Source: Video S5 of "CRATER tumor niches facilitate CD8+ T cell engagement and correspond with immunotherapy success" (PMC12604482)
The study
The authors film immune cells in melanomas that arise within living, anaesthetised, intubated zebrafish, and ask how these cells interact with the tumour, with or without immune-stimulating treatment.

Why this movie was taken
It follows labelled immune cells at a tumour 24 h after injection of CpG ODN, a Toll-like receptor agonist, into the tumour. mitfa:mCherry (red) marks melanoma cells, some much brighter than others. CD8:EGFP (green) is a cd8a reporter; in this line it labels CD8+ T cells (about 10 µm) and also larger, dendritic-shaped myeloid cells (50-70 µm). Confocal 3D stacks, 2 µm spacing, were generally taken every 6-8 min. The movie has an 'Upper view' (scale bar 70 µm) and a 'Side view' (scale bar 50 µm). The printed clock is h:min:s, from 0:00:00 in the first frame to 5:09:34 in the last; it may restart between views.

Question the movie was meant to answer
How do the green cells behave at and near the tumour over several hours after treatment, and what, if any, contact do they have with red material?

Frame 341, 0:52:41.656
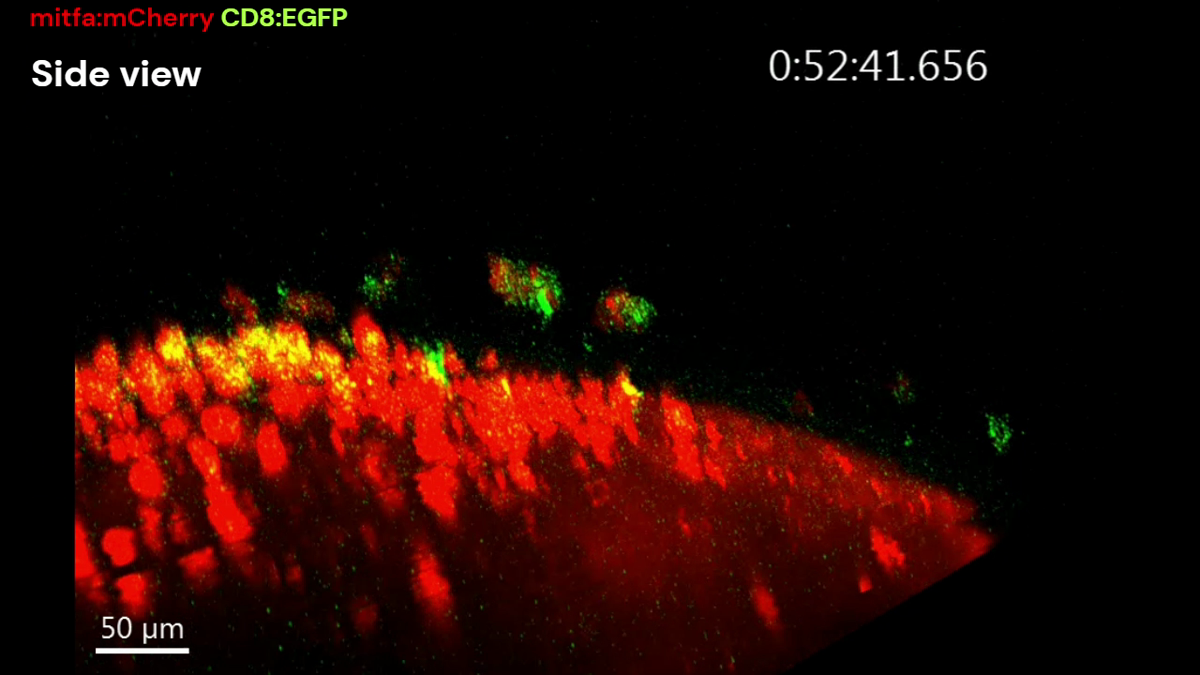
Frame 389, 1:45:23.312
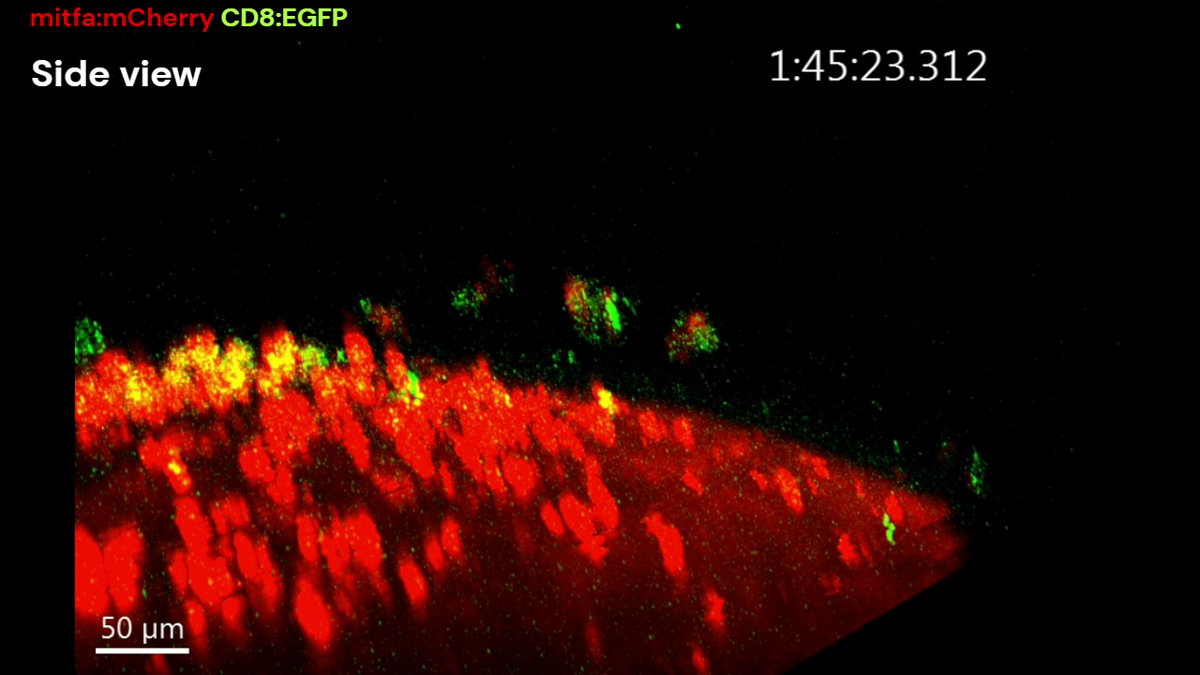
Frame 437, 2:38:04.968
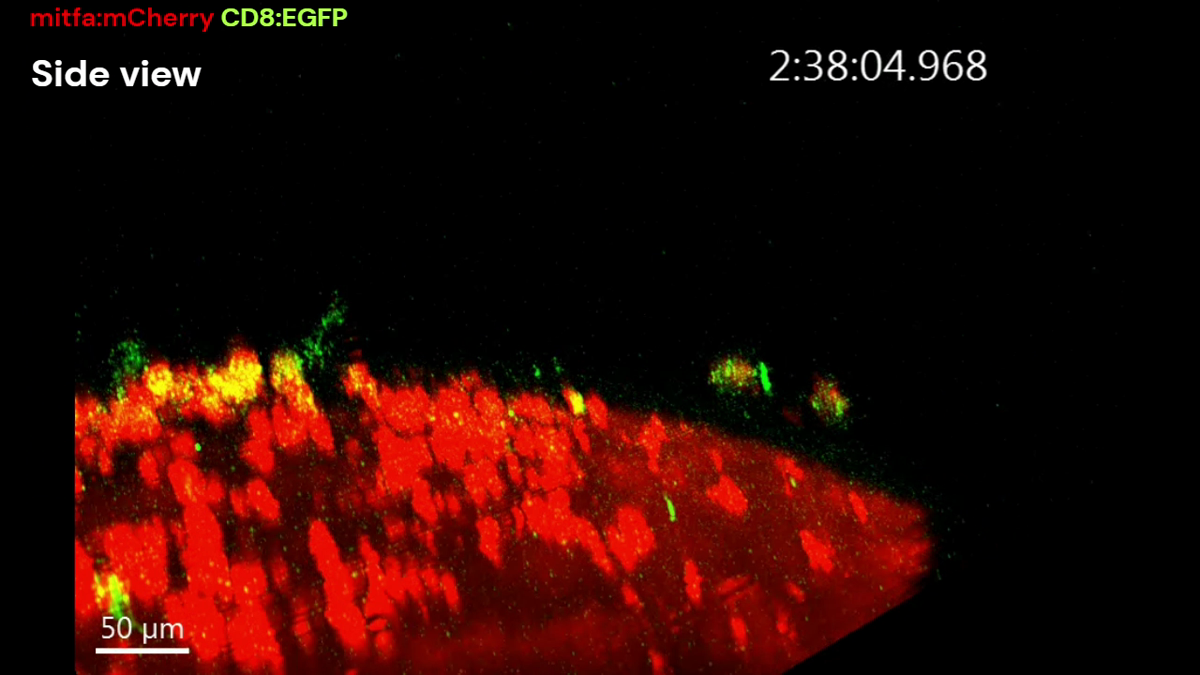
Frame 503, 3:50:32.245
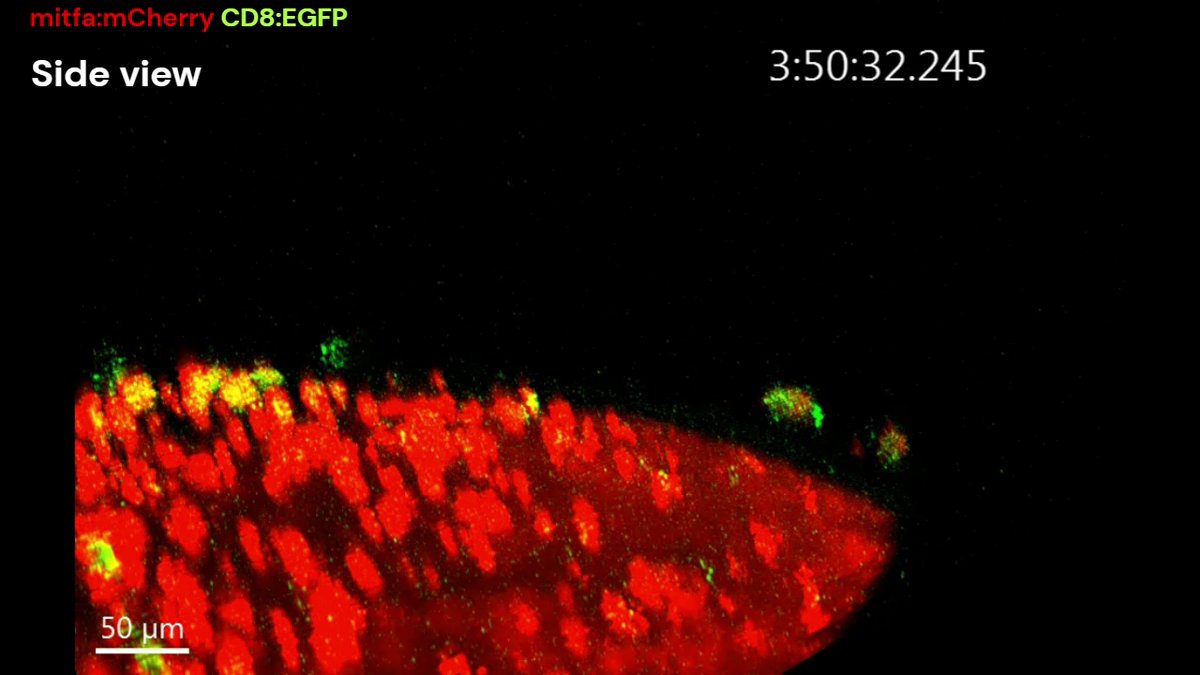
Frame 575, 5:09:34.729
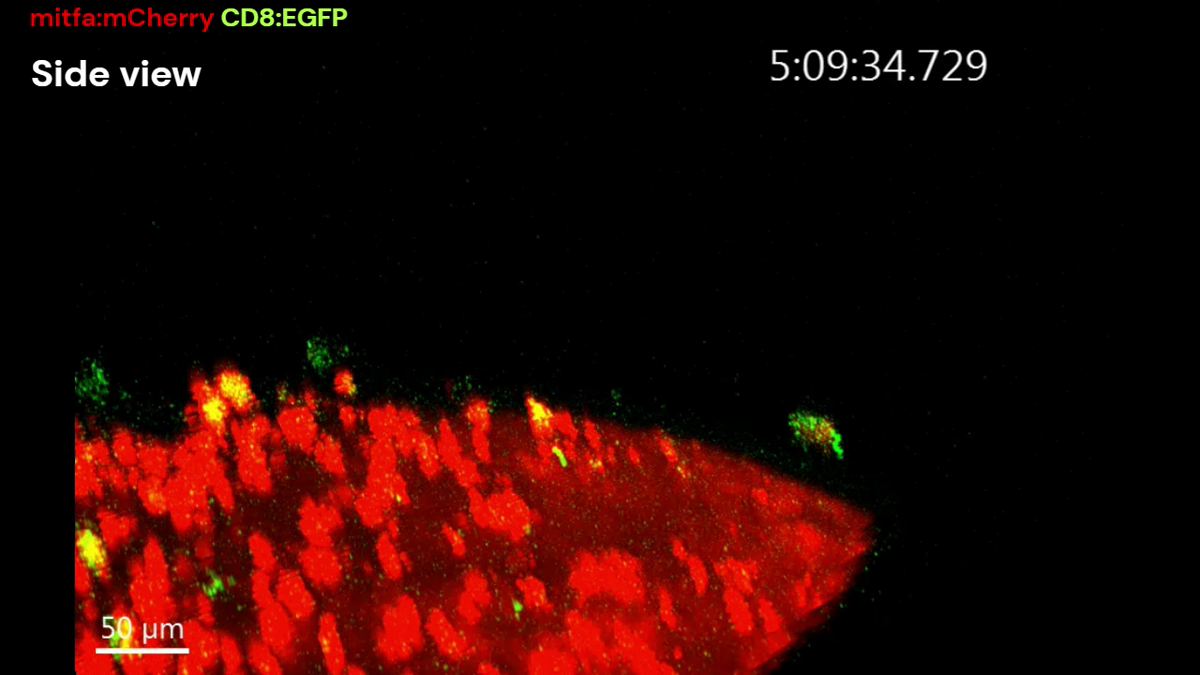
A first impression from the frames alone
A persistent EGFP-rich, mCherry-poor cell appears to cap the double-positive cluster for about 2.5 h and is gone when the cluster rounds up. Seen: in sampled stacks from about 1:32 to 4:10, a round body with much more EGFP than its neighbours sits on the flank of the yellow cluster, often protruding above it. By 4:30-4:49, when the cluster is an arch or a few rounded bodies, it is no longer distinct. The notes treat the cluster as one area and do not follow this body. Inference: it could be a cd8a-reporter myeloid cell in sustained contact with bright melanoma cells, which would be the longest candidate contact at the melanoma surface itself. Its disappearance could mean uptake of mCherry, departure or drift out of view. It could also be several cells passing through one projected position.

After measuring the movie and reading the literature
A green-rich cell stays beside a melanoma-surface cluster
In one treated zebrafish melanoma, one body about 12-15 µm wide with relatively more green than red could be followed for about three hours beside a small cluster of yellow (red-plus-green) cells, parting briefly from at least one neighbour, and then it seems to slip behind a yellow cell in the side view; lasting contact between this kind of green cell and melanoma cells is already described in the paper.

What could not be tested comes first: without single slices, a membrane or lineage reporter, or a reporter-negative fish, the cell type and true contact of this body are unknown. It is one body in one fish.

The first reader saw an EGFP-rich body on the flank of the yellow surface cluster. It is there. Stacks are held for six frames, giving 28 independent stacks from 1:25 to 4:23. The body is visible in 28 of 28, and a tracker seeded once links 28 of 28 with steps of 1.7-10.4 µm. Against this, the linked peak is not the greenest in 8 of 28, and the ratio does not exceed the greenest disc elsewhere in 6 of 28. Single identity is likely, not shown. It still carries red, so "mCherry-poor" should read "mCherry-reduced".

The upper view offers a partial cross-check. A fit places the matching body 8-27 px from the side-view body and 96-121 px from the nearby T cell, though two held-out checks missed by 27 and 48 px. There the body touches or overlaps one yellow neighbour in 10 of 13 stacks and is separated by a gap of 2-5 µm in 3. It shifts about 15 µm relative to that neighbour in 20 min, against about 6 µm for a control pair of yellow cells. After 2:24 the upper view no longer helps. So this is long residence with intermittent apposition, not an unbroken cap.

The disappearance is probably only apparent. From 4:30 the body lines up with the right-hand yellow body, whose right rim stays greener than its left in 6 of 6 stacks until 5:02 (0.62-1.15 against 0.28-0.44). By 5:09 the difference is nearly gone. I infer occlusion; haze could contribute. Uptake of mCherry is not supported, and drift off the side view is unlikely before 5:02.

At about 12-15 µm it fits a T cell or small leukocyte better than the 50-70 µm dendritic-shaped cells. A cluster cell with less mCherry, or an autofluorescent cell, is a serious rival: red and green correlate within it, and yellow bodies also occur in PBS and B2M-KO tumours (Fig 4A). Nothing here ties it to CpG.

The source passages and the five figures viewed do not mention this body, but report CD8+ cells engaging melanoma for many hours, nearly 9 h in one case. Larval zebrafish leukocytes hold transformed cells for more than 2 h. This is a modest new case of a known kind.

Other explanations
1. A melanoma or pigment-lineage cell of the double-positive cluster with less mCherry, or an autofluorescent pigment cell. For: size and granular texture like its neighbours, correlated red and green, and yellow bodies also in PBS and B2M-KO tumours (Fig 4A). Against: larger net shift than one control pair, distinct ratio. About 0.35; cannot be excluded.

2. Several cells passing one projected place. For: 8 of 28 links not to the greenest peak, larger steps at 3:57-4:10, small green fragments and faint green bodies nearby. Against: steps never above 10.4 µm, one body by eye. About 0.3.

3. Large dendritic-type myeloid cell (first reader's version allowed this). Against: 12-15 µm against 50-70 µm. About 0.1, though only part of the cell may show.

4. mCherry uptake explaining the loss. For: red rises in the mask. Against: it rises with overlap, and the green right rim persists. Under 0.1.

5. Departure or drift. For: strong drift; it reaches the left edge of the displayed upper view. Against: far from the side-view border when lost, rim still green until 5:02. About 0.2, and departure is possible by 5:09.

6. Display or splice artefact. Against: 28 independent stacks, two views for the early part. Under 0.05.

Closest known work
PMC12604482 (source; passages and 5 figures opened): nearest. Same reporter and tumour, CD8+ cells beside melanoma cells for 6-9 h, longer than here. Differs: this body and cluster are not described.

PMC3001901 (passages opened): larval zebrafish, leukocytes in contact with HRAS-transformed cells often more than 2 h, late-stage retention about 59 min, with tethers, return and engulfment. Differs: pre-neoplasia, neutrophils and macrophages, no CpG, no cd8a reporter.

PMC5173323 and PMC7387409: abstract openings only, mouse melanoma intravital imaging, not compared further.

Left as new: only the description of one green-rich body at this cluster, with a gap in 3 of 13 stacks and re-apposition.

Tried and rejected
Two-point geometry between views was inconsistent, partly from a wrong panel scale, and replaced by the landmark fit. Side-view distance to thresholded yellow is noisy because the threshold fragments the cluster; it ranged 0-19.7 µm and is not used for contact. Total green in a fixed circle falls from about 44-54 to 20-30, confounded by drift and loss of cluster cells. Peak ratios in a check are inflated at rims by haze. The first draft's "returning rim" at 4:49-5:02 is replaced by the right/left rim test, which shows green on the right rim throughout 4:30-5:02. Six literature searches; the xanthophore search did not settle the autofluorescence rival.

